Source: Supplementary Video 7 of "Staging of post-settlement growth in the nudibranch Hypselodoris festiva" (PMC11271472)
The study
The authors rear the sea slug Hypselodoris festiva from eggs to adults in the laboratory, at 22 °C in antibiotic-treated filtered sea water with the sponge Dysidea sp. as food, and divide growth after settlement into stages using features visible from outside.

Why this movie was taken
It is part of the description of the anal papilla and gill in a live, unmanipulated stage J4 juvenile (a mid-juvenile stage that begins about 42 days after hatching). Juveniles of this size were viewed under a stereomicroscope; there is no stain or fluorescent marker, so colours are natural colour and lighting. The paper describes blue and yellow mantle pigment and mantle spicules in juveniles. Single panel. Opening labels outline a gill plume (black), the anal papilla (white) and the edge of the gill cavity (red). A later label reads "×1", probably playback speed. No clock or scale bar is visible in the frames supplied, and the orientation is not stated.

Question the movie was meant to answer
Do the anal papilla, gill plume and gill cavity edge change in position or shape during the clip, and if so, how?

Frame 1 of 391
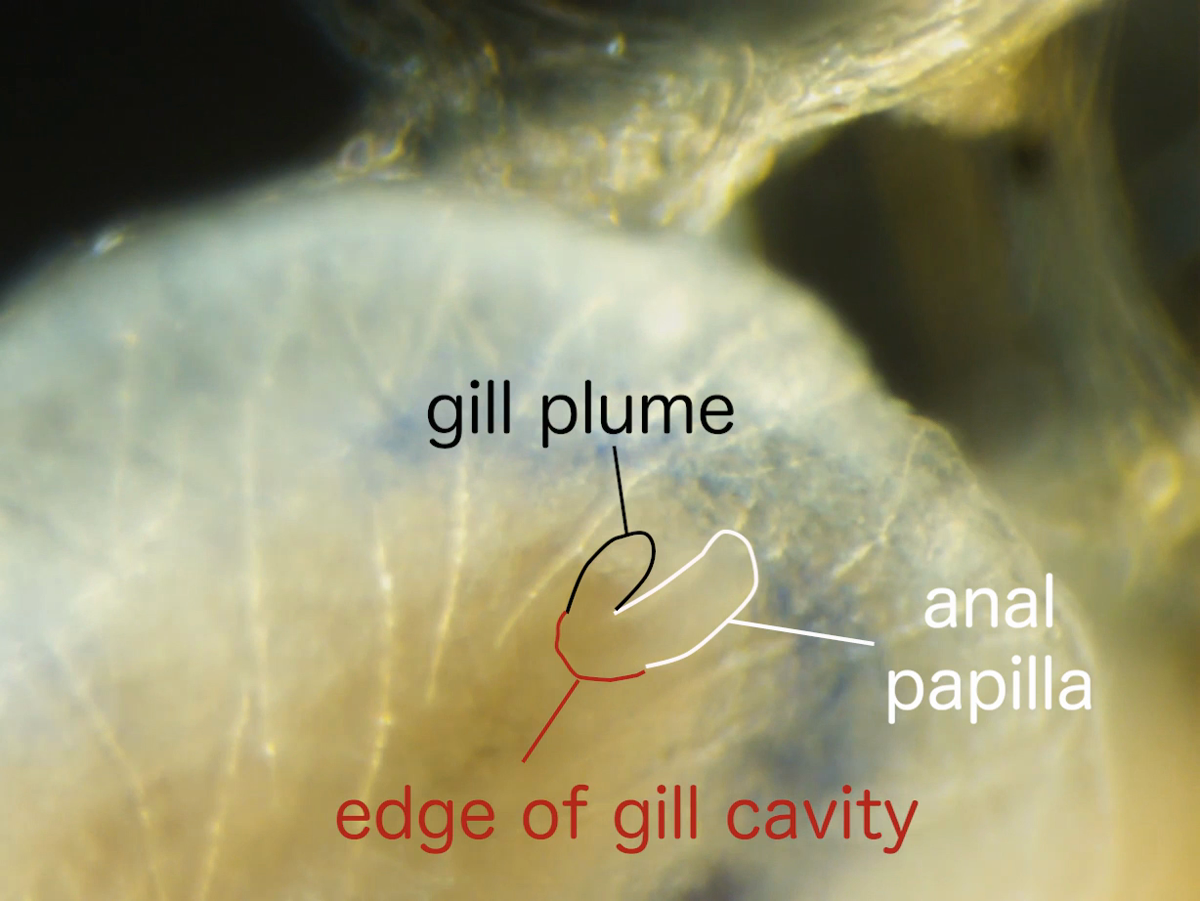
This is the rear dorsal mantle of a young dorid nudibranch, where the gut and respiratory openings share one site. In dorids like *Hypselodoris*, the gill plumes of an adult ring the anus and can be pulled into a pocket beneath the mantle. Retractor muscles are thought to draw them in, and haemolymph pressure to push them out, so thin respiratory tissue is exposed only when it is safe. The anal papilla carries the anus clear of the body, which helps keep faeces off the gill.

This mid-juvenile has an outlined gill plume and a longer anal papilla diverging from a shared base, bordered on one side by the cavity edge. Both project beyond that edge, so they seem at least partly extended. Blue pigment lies in patches around this site, and slender pale rods, probably spicules, stiffen the translucent mantle. The brownish tissue beneath is probably digestive gland, and the fibrous material against the margin may be food sponge.

The clip asks whether the undisturbed animal holds these soft parts still or moves them, and whether the cavity rim moves with them. One frame cannot show movement, and the outlines partly cover the tissue they trace.

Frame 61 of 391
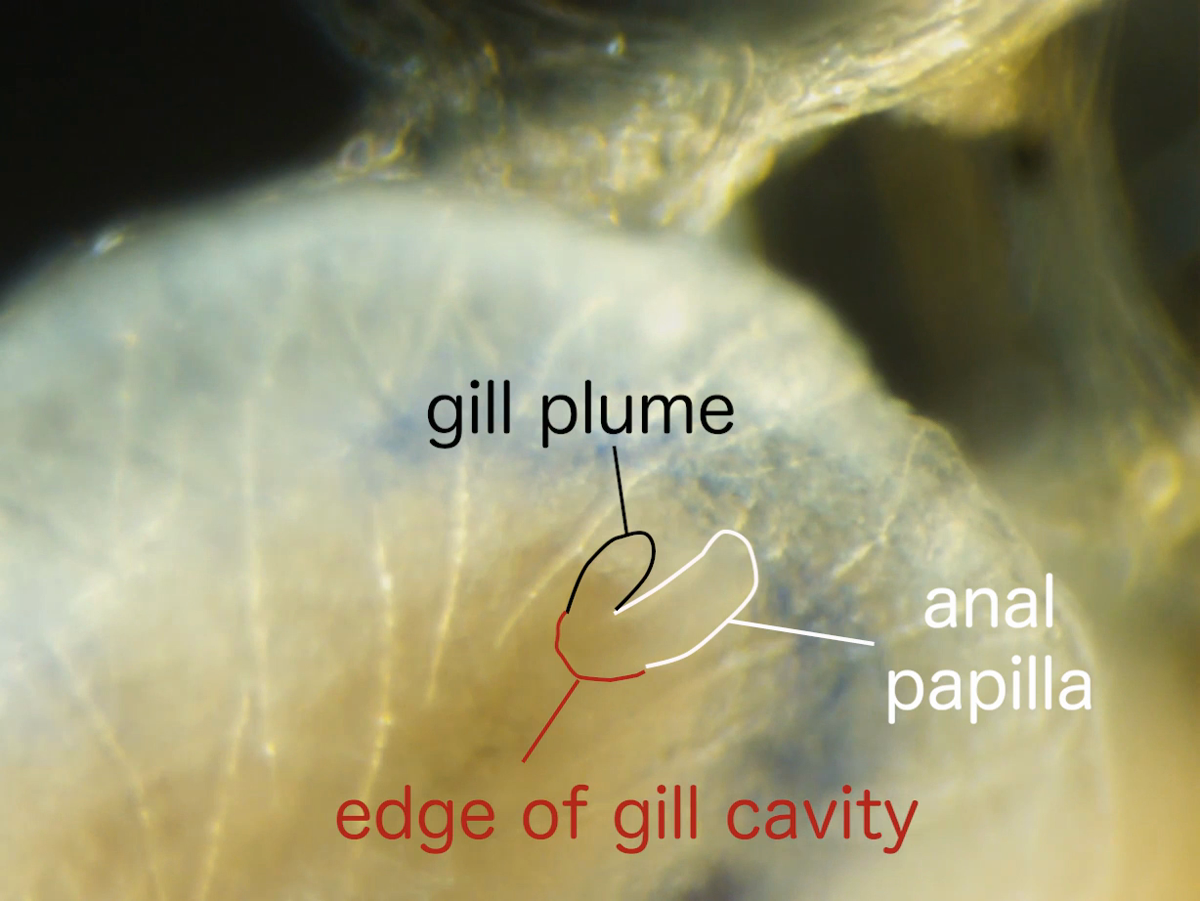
The juvenile shows no visible change over this interval. The gill plume and anal papilla stay projected past the cavity edge, and the mantle margin, spicules and blue pigment patches keep the same positions relative to one another and to the fibrous material alongside.

This does not yet show that the animal is holding its gill and papilla still. A live slug would be expected to shift a little through muscle tone or body-fluid pressure, and complete stillness under fixed outlines fits a single image held on screen for labelling, which would carry no information about movement. If the footage is running, the plume and papilla are simply resting extended, with no retraction under way. What this interval does give is a reference posture, with both organs out and the rim beside their shared base, against which later movement can be judged.

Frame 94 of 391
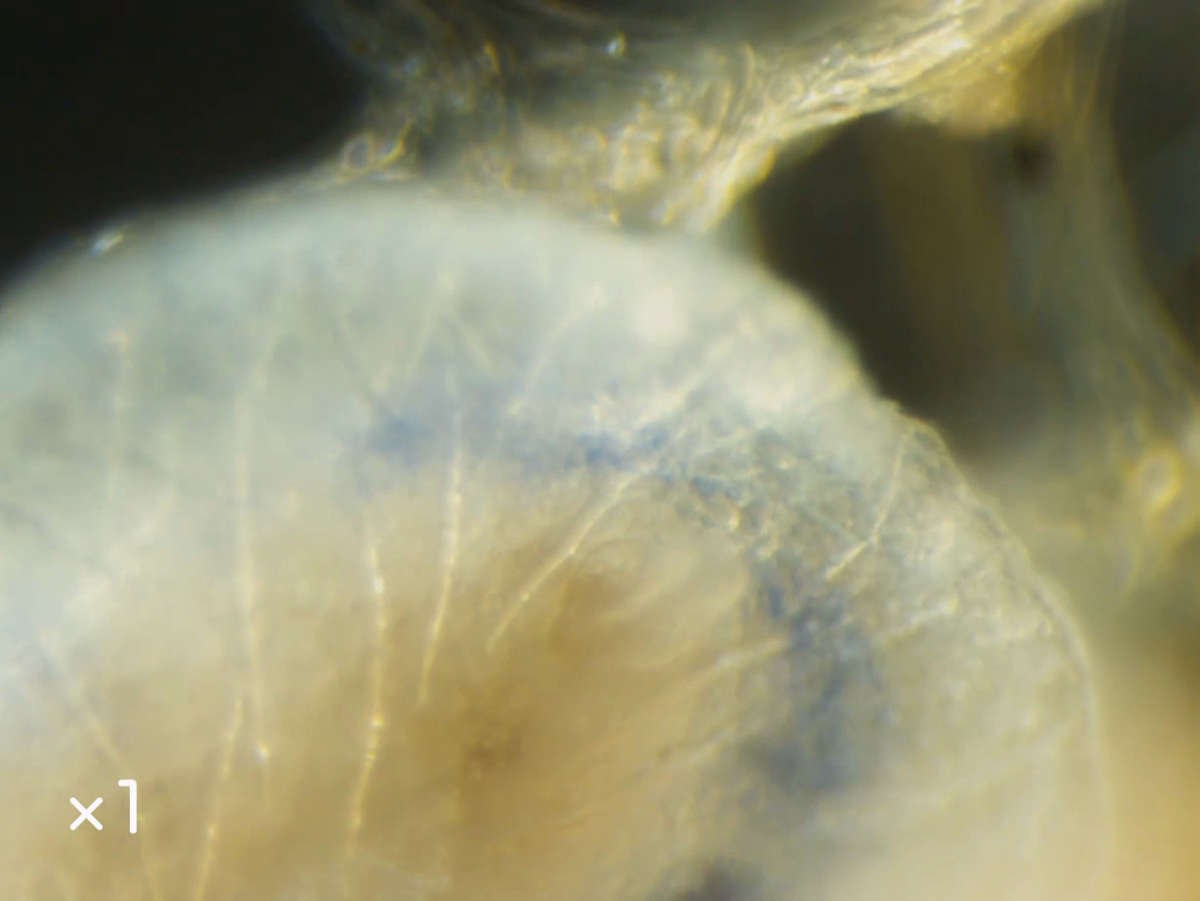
The juvenile is now seen live with both organs still extended. The papilla is a long, blunt finger whose free end reaches almost to the pigment band, and the gill plume is a shorter lobe with a finely folded tip tucked against the oblique spicule. Those fine folds are probably the first gill lamellae, which would widen the surface for gas exchange. The plume and papilla share a brownish recess at their base, bounded on the side next to the spicule by a thin edge that matches the traced cavity rim.

The rear mantle slides slightly past the fibrous material, which stays put, carrying spicules, pigment, margin and both organs by nearly the same small amount. That is a shift of the whole region, probably from a slow crawl or a change in muscle tone, and neither organ shortens. Because movement appears only once the outlines vanish and the "×1" label comes up, the earlier stillness was most likely a held image.

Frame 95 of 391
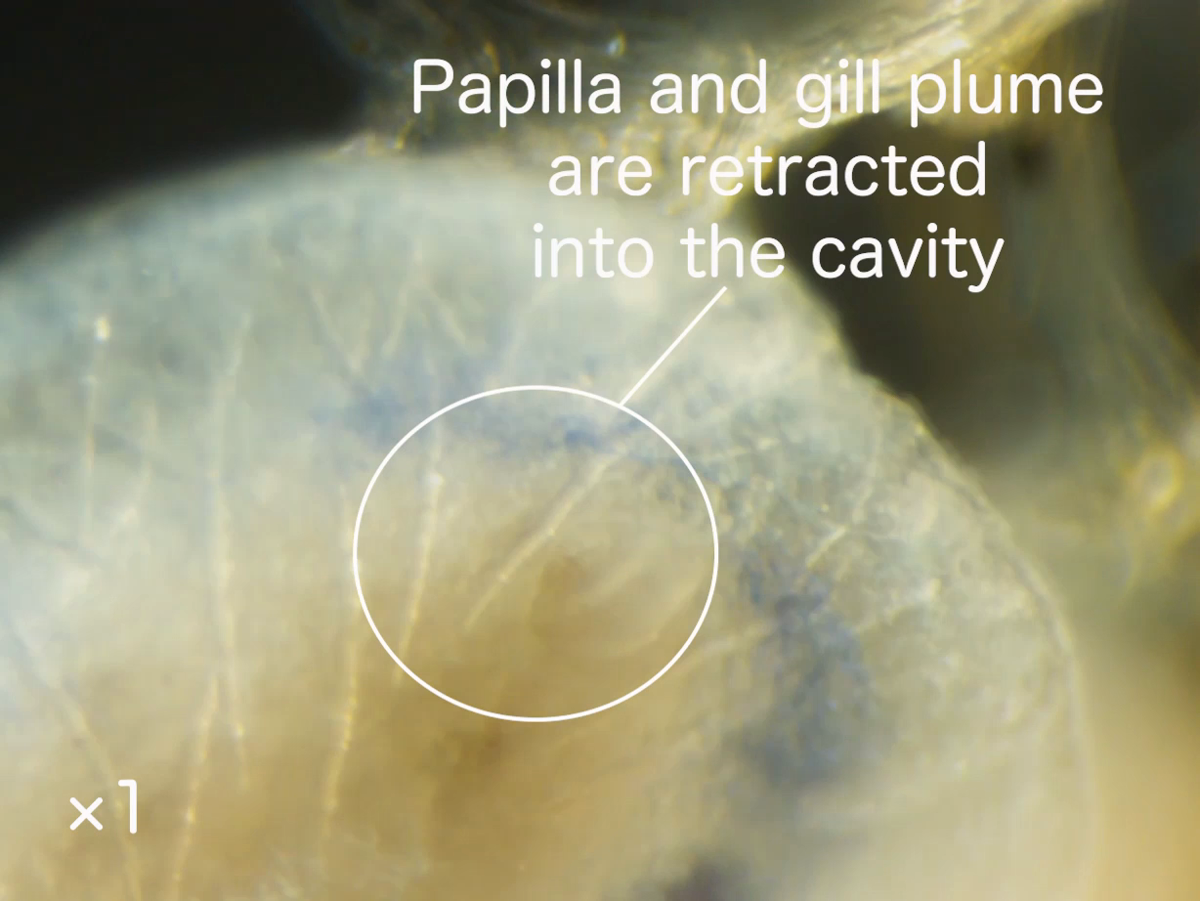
The juvenile has begun to pull in its gill and papilla. The plume's finely folded tip, clear beside the oblique spicule a frame earlier, has almost gone, and the free end of the papilla lies a little nearer to that spicule. The brownish recess and its near edge remain visible at the base, so the organs are probably sinking into an open cavity. Shortening of retractor muscle would do this, and in other chromodorids disturbed animals pull in the gill (PMC3631210), although nothing in the frame shows a stimulus. The authors' label that both are retracted into the cavity therefore marks the start of withdrawal, because the papilla is still long.

The whole rear mantle has also shifted outward and sideways past the stationary fibrous material, with spicules and pigment moving together. The shift is far larger than those just before it, and the focus changes, so this is more likely a cut to a slightly later moment than a twitch. The speed of plume withdrawal cannot be taken from it.

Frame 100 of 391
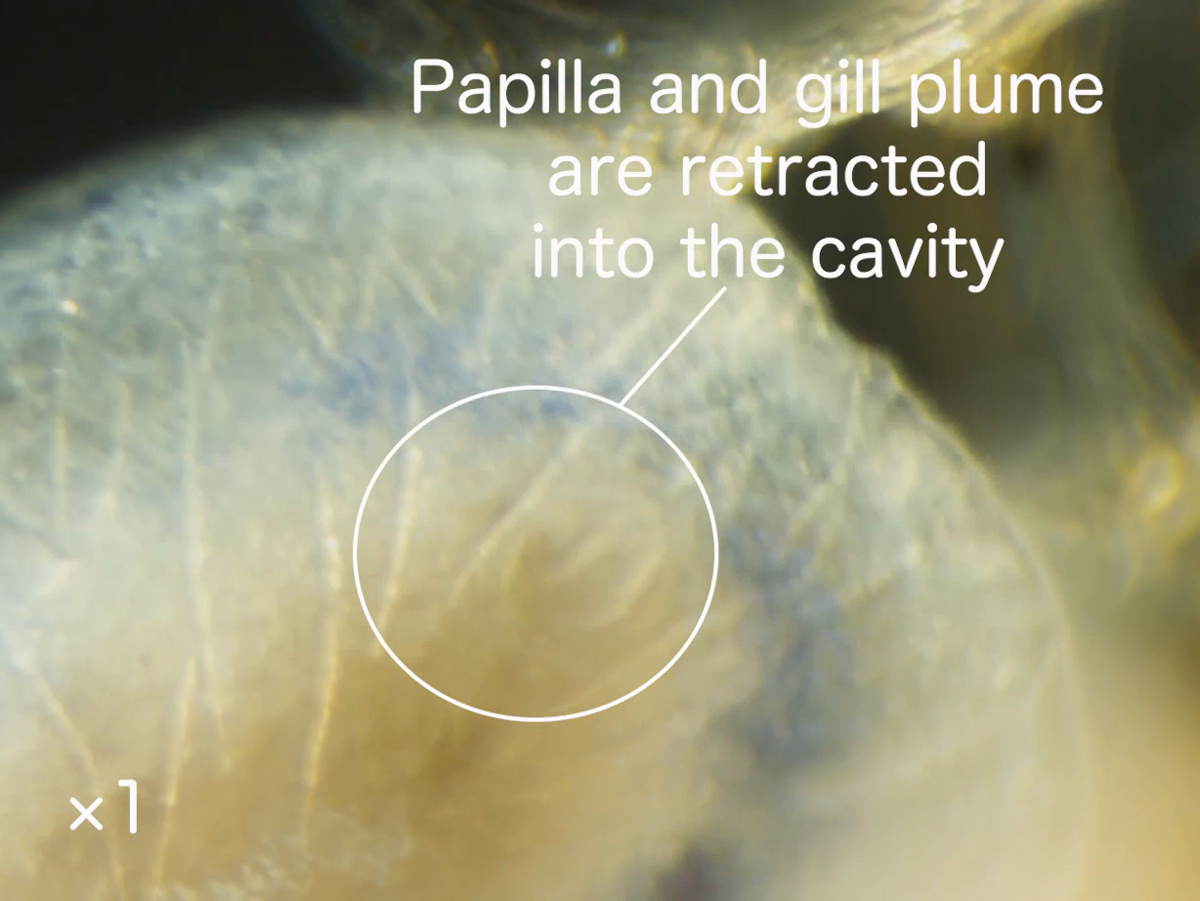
The juvenile shortens its anal papilla further as its rear mantle moves outward. The free end of the papilla draws back toward the oblique spicule while its base stays close to the same place, so the organ itself is contracting and is not just being carried. Its outline becomes a shorter, broader U, and the plume no longer shows as a separate lobe, probably because it now lies deeper in the cavity. The recess beside the papilla stays open, bounded by the near edge of the cavity.

Spicules and both pigment patches travel together past the stationary fibrous material, creeping at first and then jumping late in the interval before starting to slow. A sudden start followed by slowing suggests a muscle contraction, and haemolymph squeezed out of the shortening organs or from elsewhere in the body could help fill the mantle. The granular surface near the far margin sharpens while the fibrous material stays equally clear, so the body wall has probably also tilted or risen.

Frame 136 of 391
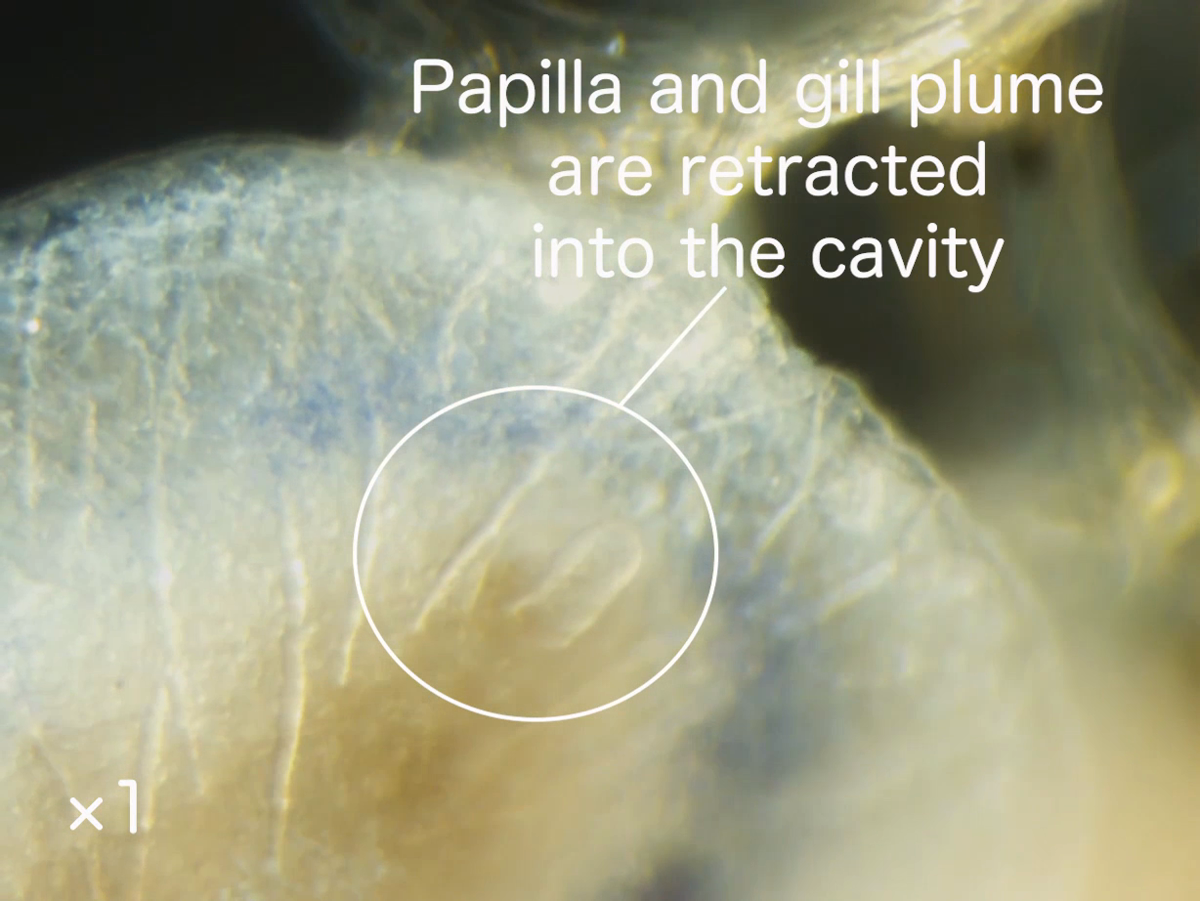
The juvenile finishes one shortening of its papilla and then partly re-extends it. As the mantle completes its outward move, the papilla contracts to a short, broad lobe, about two thirds of its length when first seen live. From about the middle of the interval its free end pushes out again toward the pigment band and it becomes a narrow, blunt finger, recovering most of that length. The base stays near the same point beside the oblique spicule, so this is elongation of the organ. The recess between papilla and near cavity edge opens more clearly as it lengthens. Haemolymph pressure refilling the papilla as its retractor muscle relaxes would fit. No plume lobe reappears, so the gill probably stays withdrawn while the papilla lengthens.

The mantle draws back from the fibrous material over the same period as the re-extension, carrying its spicules without bending. Organ and body wall therefore change together here, perhaps because fluid moves between them or because one motor command reaches both. Tilt may exaggerate the change.

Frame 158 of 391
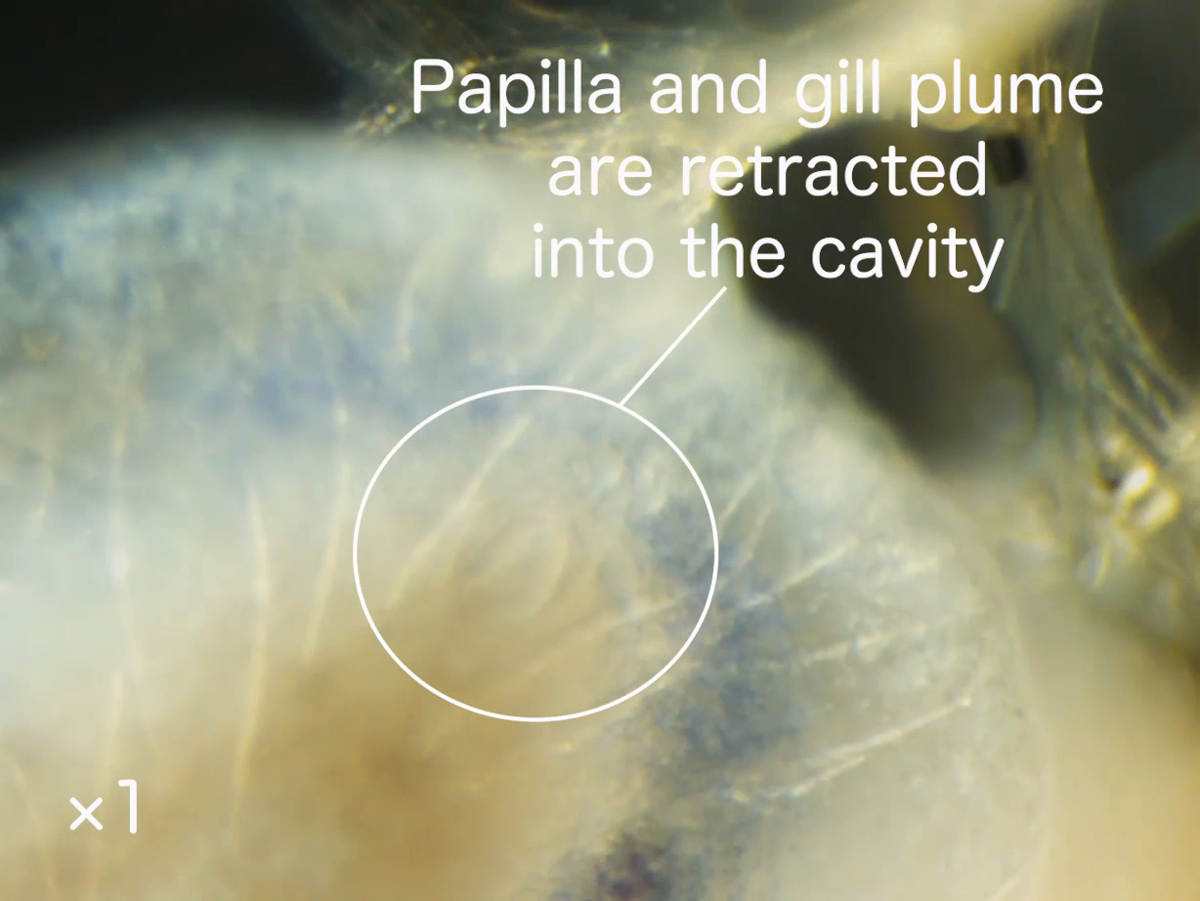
The juvenile shortens its papilla a second time. The narrow finger starts to broaden about midway, and its free end then draws back toward the oblique spicule until the organ is again about a quarter shorter and rounded, while its base shifts much less. Neighbouring mantle landmarks keep nearly the same distance from the spicule, so foreshortening of the skin does not account for the change. Longitudinal or retractor muscle is the likely cause. The recess beside the papilla narrows as it rounds, which fits an organ settling back into its cavity.

The mantle first finishes its inward draw, then moves outward as the papilla shortens, with spicules and rear pigment travelling by about the same amount. This repeats the pairing seen before, with withdrawal going with outward movement of the body wall. Late in the interval the fibrous material and rear spicules sharpen, the far margin blurs, and everything slips sideways together, which is refocusing. The sideways slip and final softness are therefore not organ movement.

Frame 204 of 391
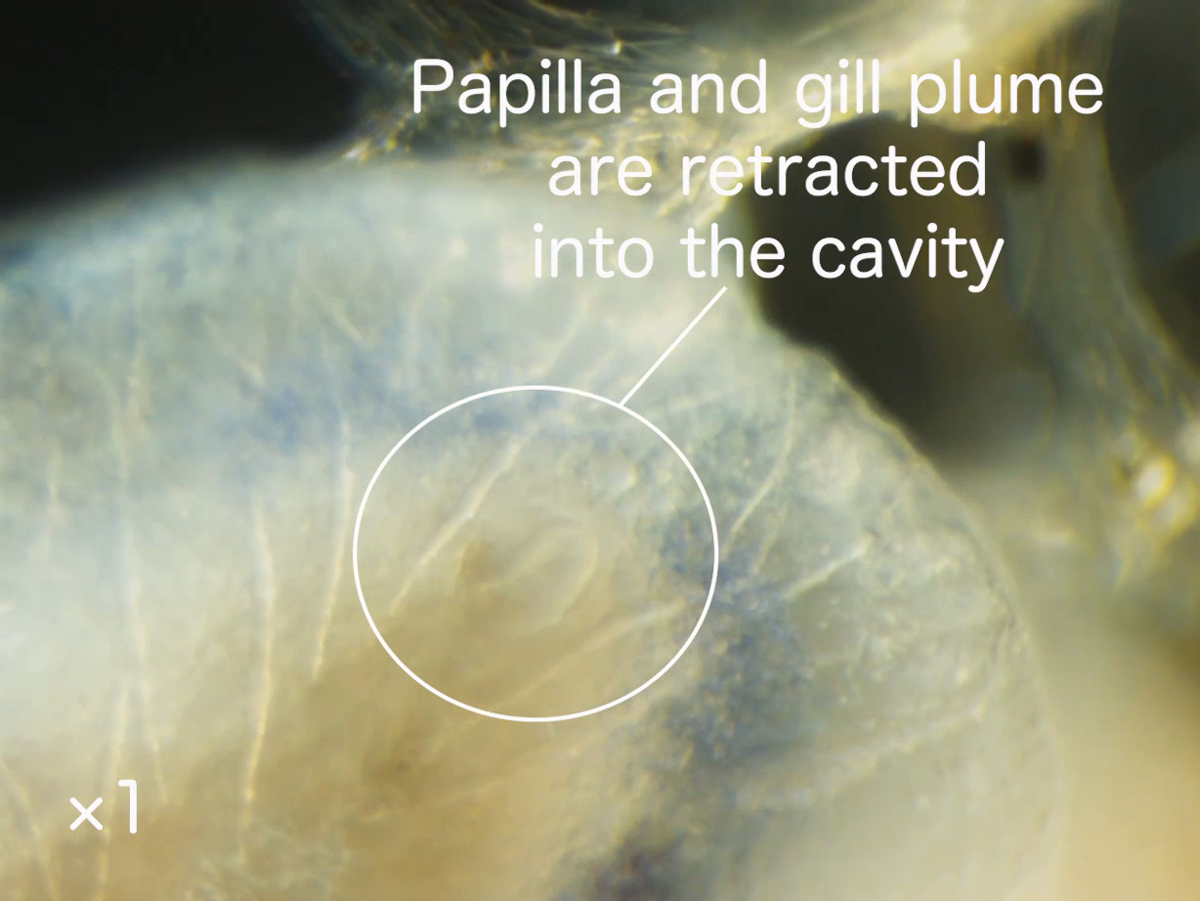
The juvenile re-extends its papilla a second time. The organ stays short and round at first, then its free end advances toward the pigment band and it becomes a narrow finger, recovering much of the length it had lost. By the end the free part is broader, more of a loop, but still reaches well out from the oblique spicule. The base changes little, and nearby mantle landmarks keep their spacing, so the papilla itself is lengthening. Muscle relaxation with haemolymph refilling would produce this.

A brown spot becomes clear again between the papilla and the near cavity edge. It lies where the recess showed earlier whenever the papilla was long, so it is probably the open part of the cavity. No plume lobe comes out of it, which suggests that the gill can stay withdrawn while the papilla lengthens.

The mantle holds its outward position while the papilla is short, then draws in as the papilla extends, with rear pigment, spicules and edge moving in the same direction. The sharpening and blurring of the far mantle in mid-interval is partly refocusing, because the fibrous material changes sharpness in step.

